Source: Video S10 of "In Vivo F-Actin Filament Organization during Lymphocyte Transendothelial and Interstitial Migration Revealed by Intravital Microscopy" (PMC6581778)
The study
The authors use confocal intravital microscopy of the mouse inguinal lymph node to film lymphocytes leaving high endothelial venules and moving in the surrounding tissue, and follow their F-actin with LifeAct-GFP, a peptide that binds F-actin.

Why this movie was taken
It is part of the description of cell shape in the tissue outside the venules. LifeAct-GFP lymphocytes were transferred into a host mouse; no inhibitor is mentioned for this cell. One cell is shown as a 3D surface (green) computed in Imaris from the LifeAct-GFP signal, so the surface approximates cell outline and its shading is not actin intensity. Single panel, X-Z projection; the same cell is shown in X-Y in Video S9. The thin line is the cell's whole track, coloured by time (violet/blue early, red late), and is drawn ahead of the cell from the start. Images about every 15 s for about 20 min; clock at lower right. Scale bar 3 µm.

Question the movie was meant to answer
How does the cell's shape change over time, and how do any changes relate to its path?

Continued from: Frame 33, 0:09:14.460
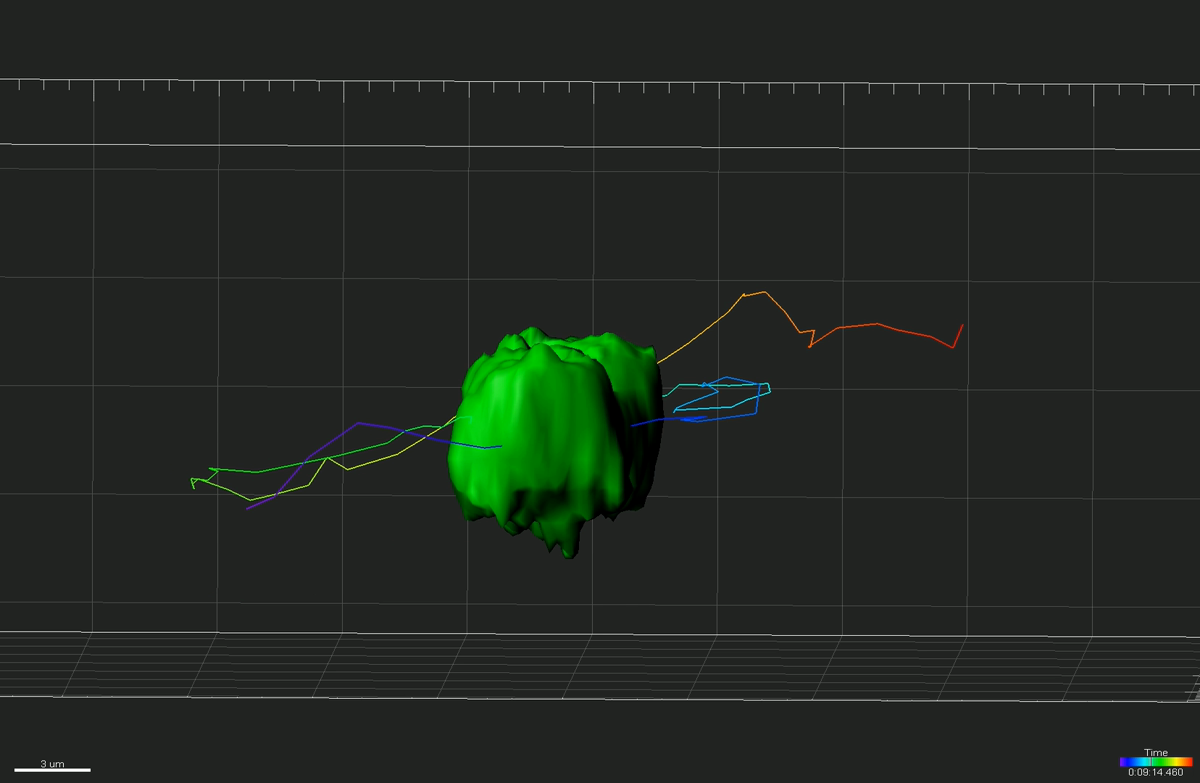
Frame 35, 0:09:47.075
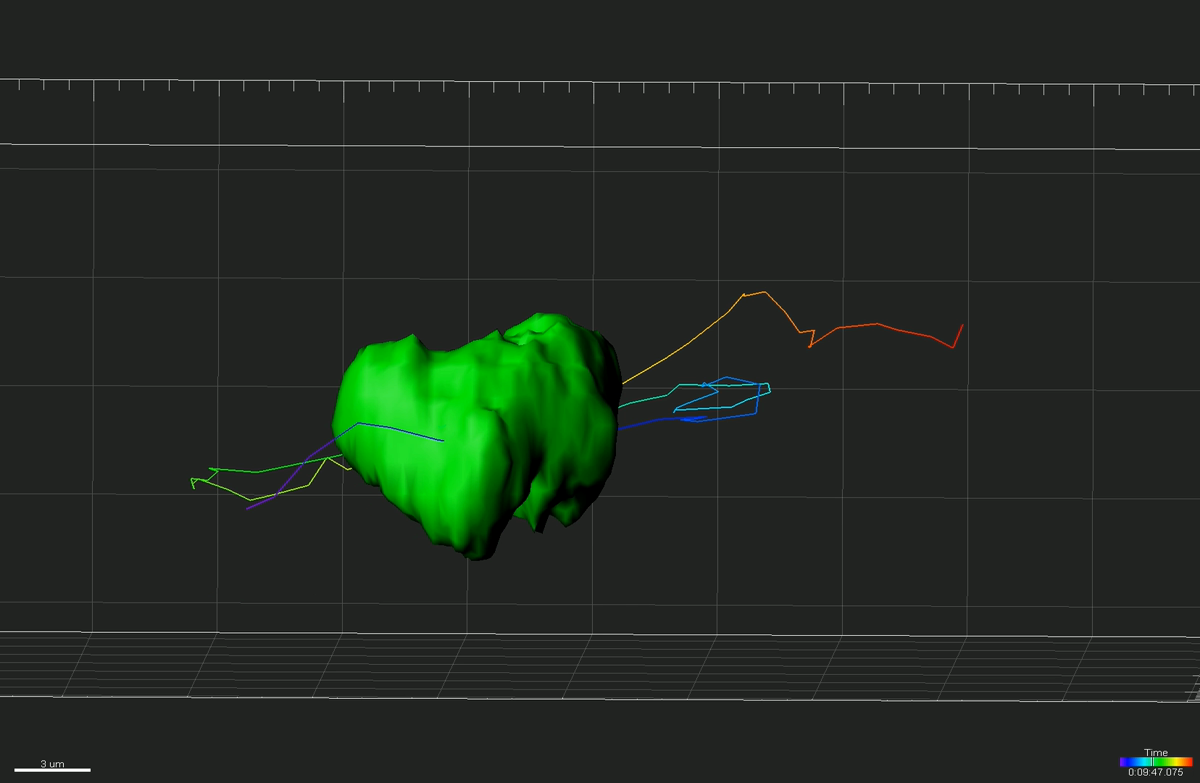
The lymphocyte is in the extension half of another cycle, with its front speeding ahead while its rear lags. The front gains nearly 2 µm in the first 16 s and almost 3 µm in the next, whereas the rear follows by only about 1 and then 0.7 µm. The cell stretches from 8.5 to more than 11 µm as its centre moves nearly 6 µm/min. Actin-driven protrusion is probably outpacing rear contraction or adhesion release.

A tall lobe rises opposite the deep side while a smaller one forms at the leading edge. The leading lobe then becomes broad. The tall lobe has either subsided or been overtaken and merged into the trailing one, perhaps as a losing side protrusion. The earlier thin finger is gone, so it was at most transient.

The groove between the lobes now lies about 4 µm further along the path. If it is the same groove, it travels with the cell, favouring a cortical fold or constriction over a fixed gap here.

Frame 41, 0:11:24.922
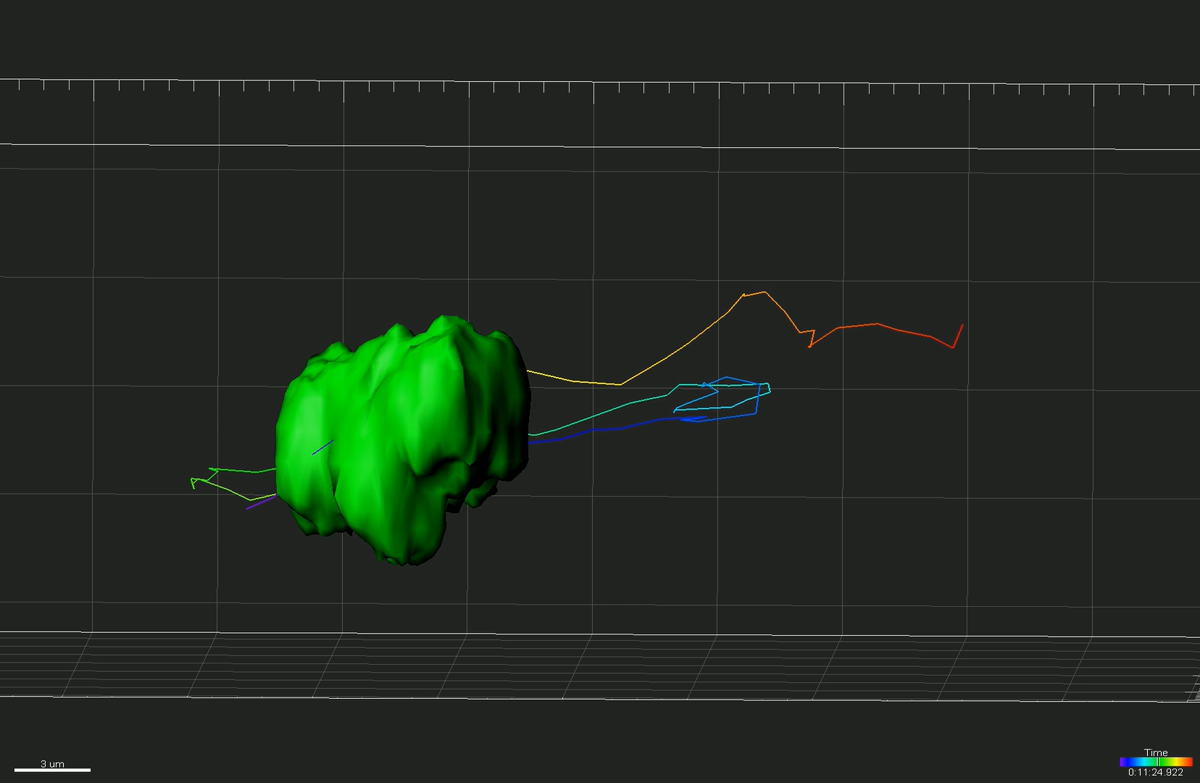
The lymphocyte slows and swings its heading to one side and back, keeping its rear as the rear. It enters the retraction half of its cycle without a large rear jump: in the first 16 s the rear draws in nearly 2 µm while the front stands still. Both ends then barely move, and the front slips back about 0.5 µm by 49 s, but part of this standstill is projection. In the X–Y view of the same cell the centre moves almost 3 µm along the viewing axis in that time, and a small knob at the front is lost as the neighbouring side takes over. The rear resumes a slow advance as the front recovers, shortening the cell from 11.5 to just over 9 µm. The front then pushes out about 0.8 and 1.3 µm in the last two steps, faster than the rear, and a distinct leading lobe forms. The centre averages about 2 µm/min here, and under 4 µm/min along its full track.

Actin-driven protrusion probably faltered and shifted between neighbouring lobes of the front while contractility stayed at the rear. A tight passage or weaker chemokine cue could also slow it. Small lobes come and go on the deep side, perhaps as exploratory protrusions. Compaction here ends in renewed inward advance, so it need not lead to reversal.

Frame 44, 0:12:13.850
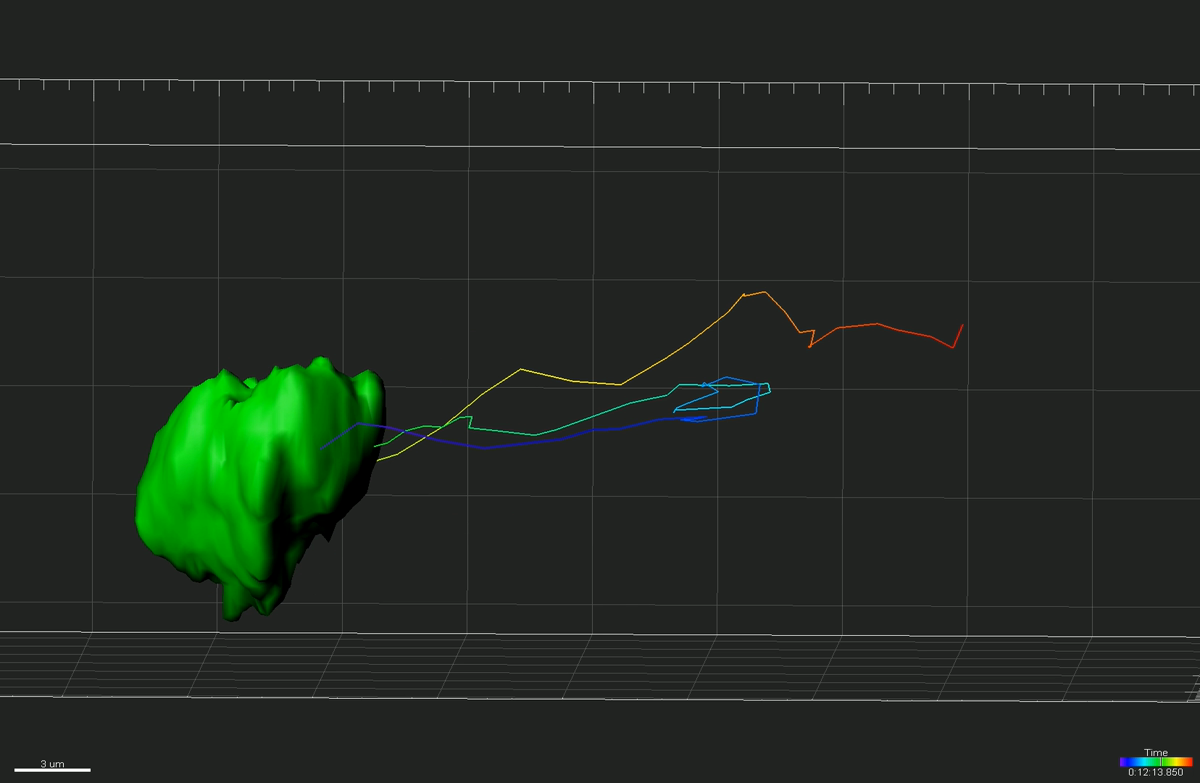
The lymphocyte leaves its slow phase and resumes a full extend-then-retract cycle as it heads back inward. For the first 16 s the front gains about 1.5 µm while the rear stays put, opening a shallow saddle between two lobes. The front then gains about 1 µm more and the rear starts to follow, with the cell about 12 µm long. In the last 16 s the rear jumps nearly 5 µm, the largest jump so far, and the front surges almost 3 µm. The cell shortens to about 10 µm, having averaged roughly 7 µm/min.

In the X–Y view of the same cell the rear is drawn out into a narrow, uropod-like tail at 11:58 behind a broad front, and that tail is what shortens in the jump. Its shape suggests an attachment giving way or a tail squeezed in by rear actomyosin; escape from a tight spot could look the same. Because front and rear speed up together, contraction may also be pushing cell contents forward. The cell now slopes toward the deep side, where a blunt lobe projects, as its path dips that way. Its centre is about 2 µm past its starting point along the path, and it has not yet turned. The slowdown was therefore followed by renewed movement of the same front, not by a reversal.

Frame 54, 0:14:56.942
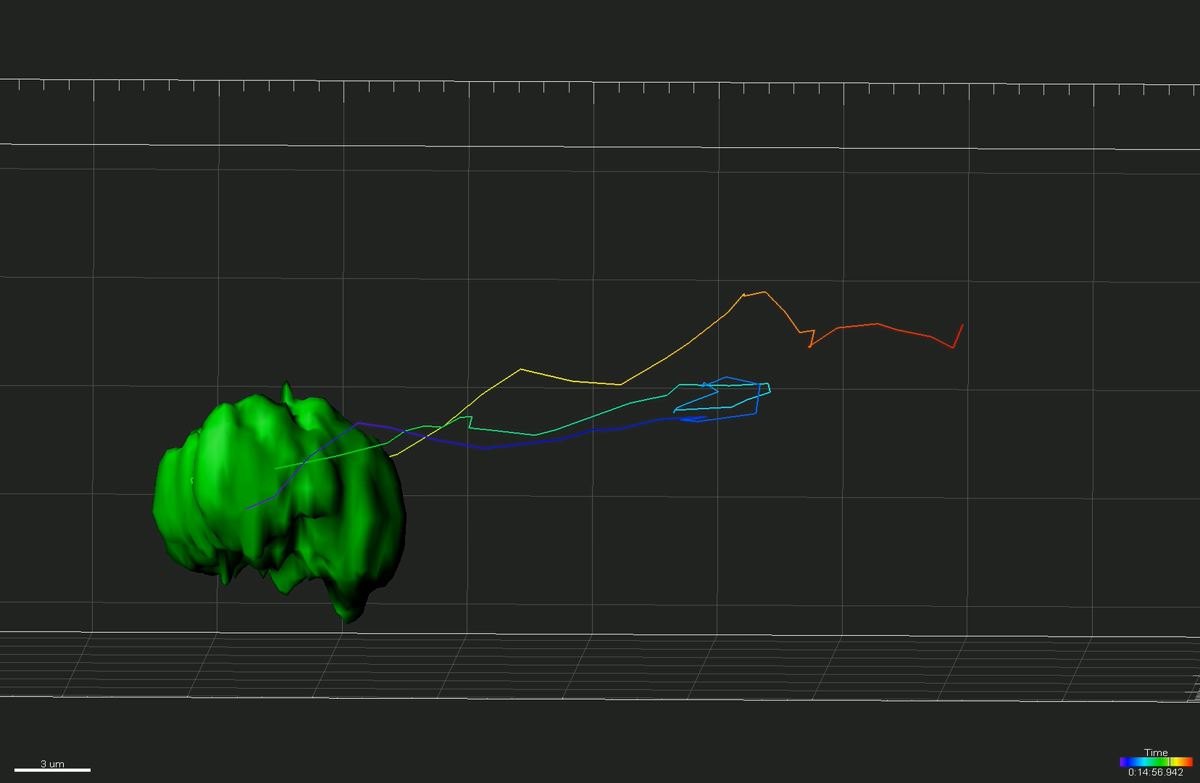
The lymphocyte ends its return run, lingers and turns outward again, led by a new lobe on its outward side. Its rear first draws in about 3 µm within 33 s while the front advances and then slips back. The cell stays within about 1 µm of the same spot for more than a minute. By 13:35 it is only 6.5 µm long but over 12 µm deep, and in the X–Y view of the same cell it is a compact body 7 to 8 µm across, so this compaction is real. Contents may be squeezed across its path, though flattening against an obstacle could look similar. A small knob on the outward side at 13:19 is withdrawn within 16 s, probably a first failed protrusion.

A lobe then emerges on that side, slowly at first, then by about 2 µm in 16 s. At 14:24 a deep cleft seems to separate it from the tall old-front lobe, but in X–Y the body is continuous and broad, so the cell is grooved rather than pinched to a thin bridge. The new front gains nearly 3 µm more, the old one withdraws about 1 µm, and the cell lengthens to 10 µm as the cleft fills. The centre also moves about 3 µm along the viewing axis, so the turn is again partly sideways. Compaction precedes it, but the turn itself is stretched and lobed, and it lies far from the earlier loop, so one local obstacle cannot explain both.

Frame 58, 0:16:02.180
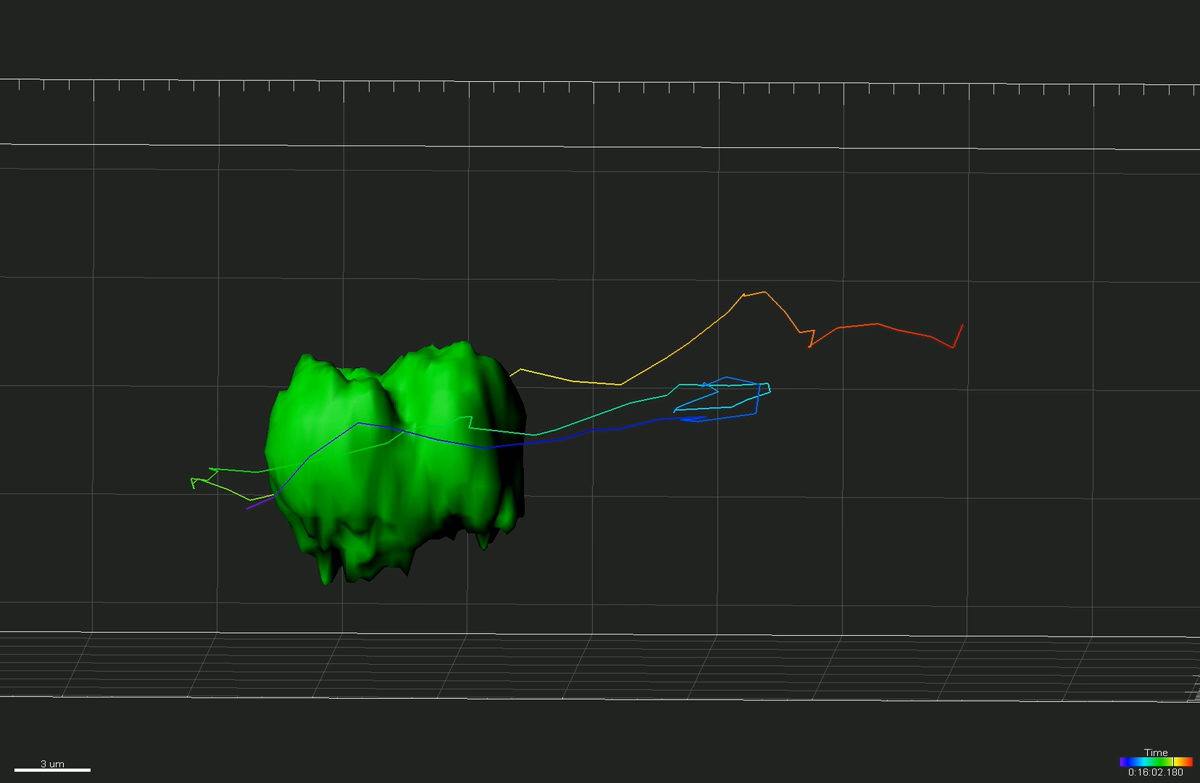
The lymphocyte holds its new outward polarity, so the third change of direction becomes a sustained run, though it hesitates before accelerating. Both ends first shift about 1.2 µm, with the body split into a trailing, a tall middle and a small leading lobe. The front then stalls while the rear gains about 0.5 µm, and the trailing lobe merges into a rounded mass. The old front never re-extends, probably because contractility has settled there, as it seemed to during the return run.

As the front restarts, the leading half pushes a blunt lobe toward the deep side, away from the upcoming path. Within 16 s that lobe is gone, while the front advances about 2.6 µm and the rear more than 2 µm. This looks like a side protrusion that lost out to the leading one, although contents squeezed around a neighbour could look similar. The cell stays about 10 µm long and becomes two-lobed, so both ends accelerate together without marked stretching beforehand.

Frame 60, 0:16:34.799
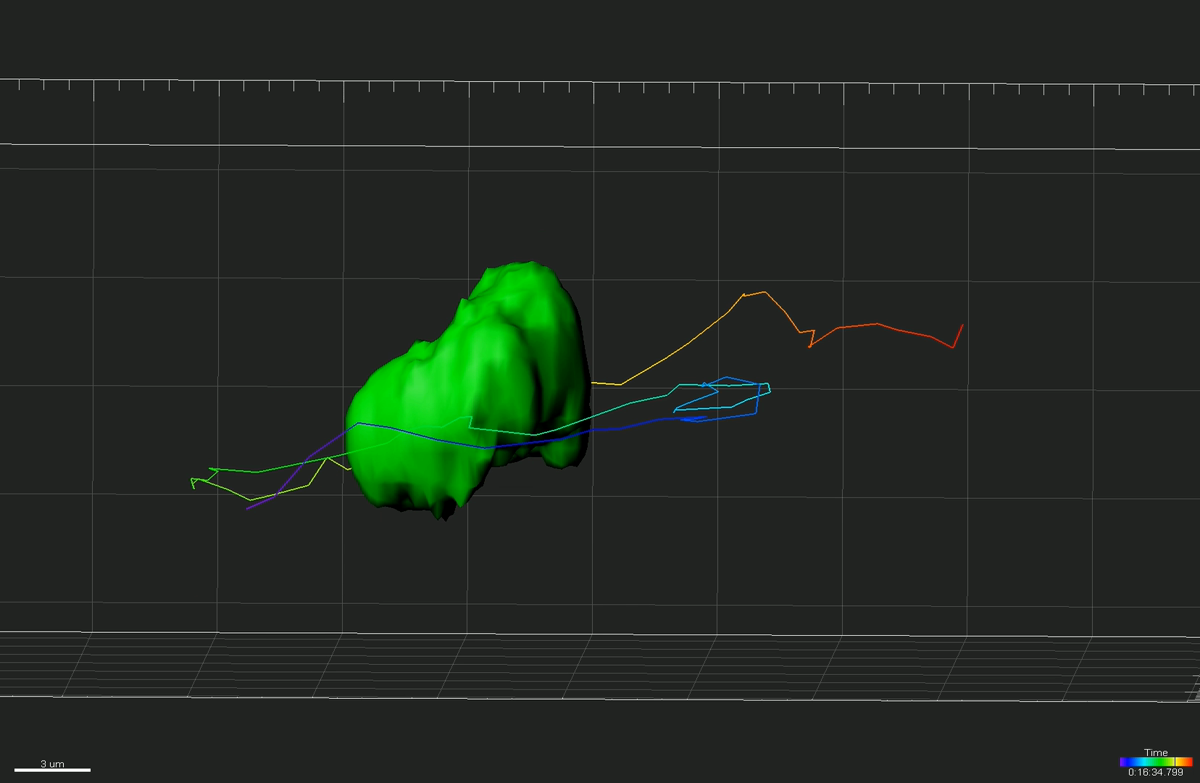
The lymphocyte keeps running outward and climbs away from the deep side, tilting its body rather than rounding up or repolarising. Its front and rear advance together by about 1.7 µm in the first 16 s. The front then slows to about 1 µm while the rear gains nearly 1.5 µm, so the cell averages about 6 µm/min along this axis, and over 7 µm/min with its climb, and shortens only slightly, to about 10 µm.

The leading half grows into a tall lobe reaching about 3 µm further from the deep side, while the deep margin withdraws by a similar amount and the centre rises about 2.5 µm. The trailing half's upper side does not rise, so this is reorientation of the cell rather than tissue drift in depth. Actin-driven protrusion has probably shifted to one side of the front, with contractility drawing in the deep side, though a passage between unlabelled neighbours could impose the same slope. The tall lobe and the climb develop together, so this shape change accompanies a gentle turn; whether it comes first cannot be told at this frame rate.

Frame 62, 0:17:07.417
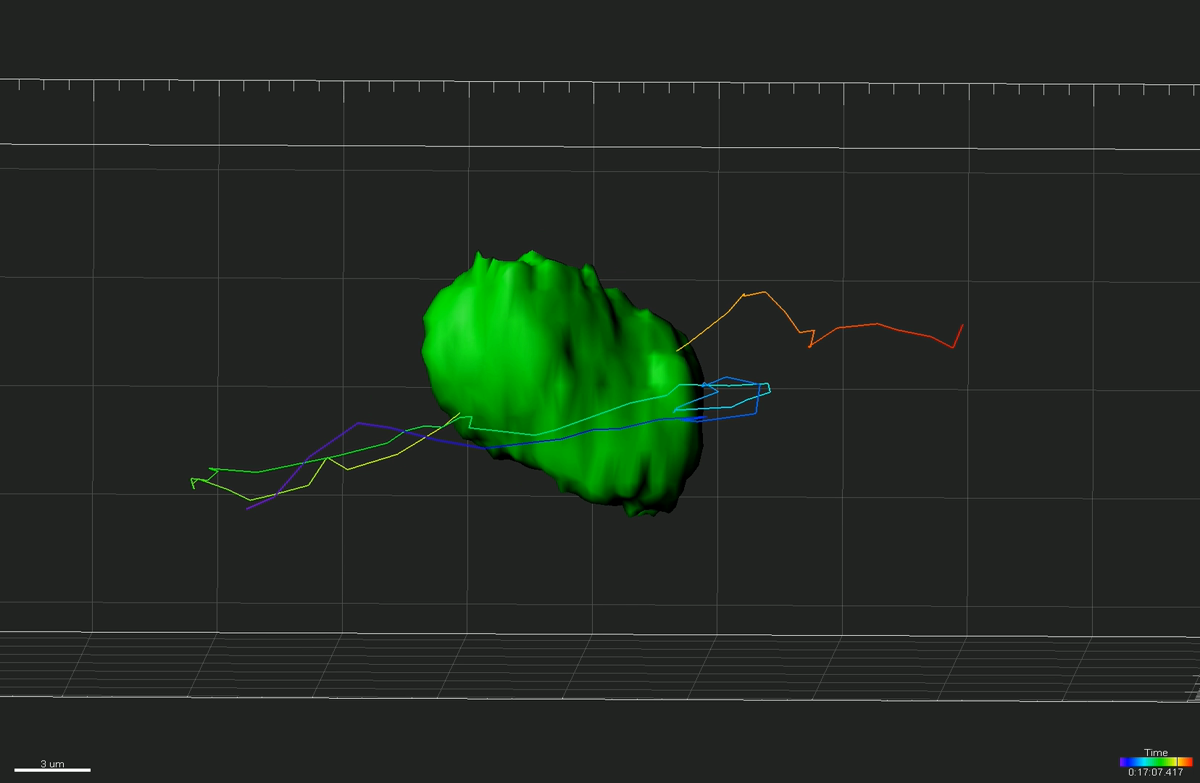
The lymphocyte speeds up outward to about 7 µm/min but reverses its slant, with its leading half now reaching toward the deep side. In the first 16 s its front gains about 2 µm, mainly through a blunt lobe growing low on the leading side, while the rear gains only 1 µm. The trailing half's deep margin draws in by about 2 µm. Both ends then advance by 2 µm or more, the cell reaches about 11 µm, and the lobe merges into a broad leading half as the cleft beside it fills. In the X–Y view of the same cell it is slender, about 11 µm by 6.5 µm, and aligned with its path.

Actin-driven protrusion has probably switched to this lobe, while contractility lifts the trailing half from the deep side. The tall lobe hardly moves forward overall and ends up over the trailing half, so the cell appears to flow past it, though squeezing between unlabelled neighbours could look similar.

The centre rises about 1 µm in the first 16 s and then stops climbing as the slant reverses. Tilt and climb therefore change together again, although both are read from the same outline and are not independent.

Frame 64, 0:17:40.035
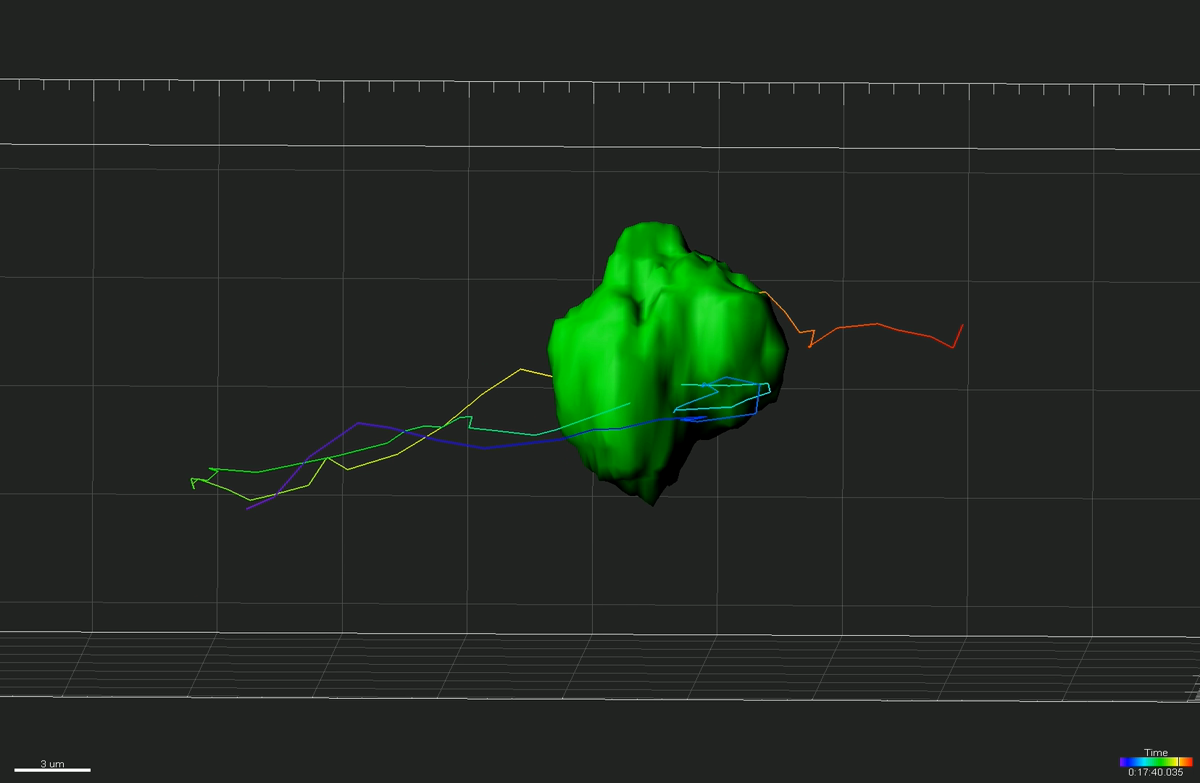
The lymphocyte keeps running outward at 7–8 µm/min, now with a new leading lobe that leaves its deep-side lobe behind. In the first 16 s an oblique cleft splits the body into a slanted trailing mass, which includes the deep tip, and a leading lobe set further from the deep side. Both ends keep advancing, but the rear gains about 2.5 µm per step against 1.5–2 µm for the front, so the cell shortens from 11 to 9.5 µm.

The deep tip hardly moves forward, shifting from leading to trailing half as the cell passes it, while the new front broadens and a blunt knob rises opposite. Protrusion has probably moved to the upper side of the front as contractility draws in the rear; an adhesion or a neighbour holding the tip could also explain its lag. My earlier suggestion that the deep lobe had become the front holds only briefly. The upper lobe appears 16 s before the centre starts to rise again, by about 1 µm, so shape may slightly lead steering here, though one frame is thin evidence.

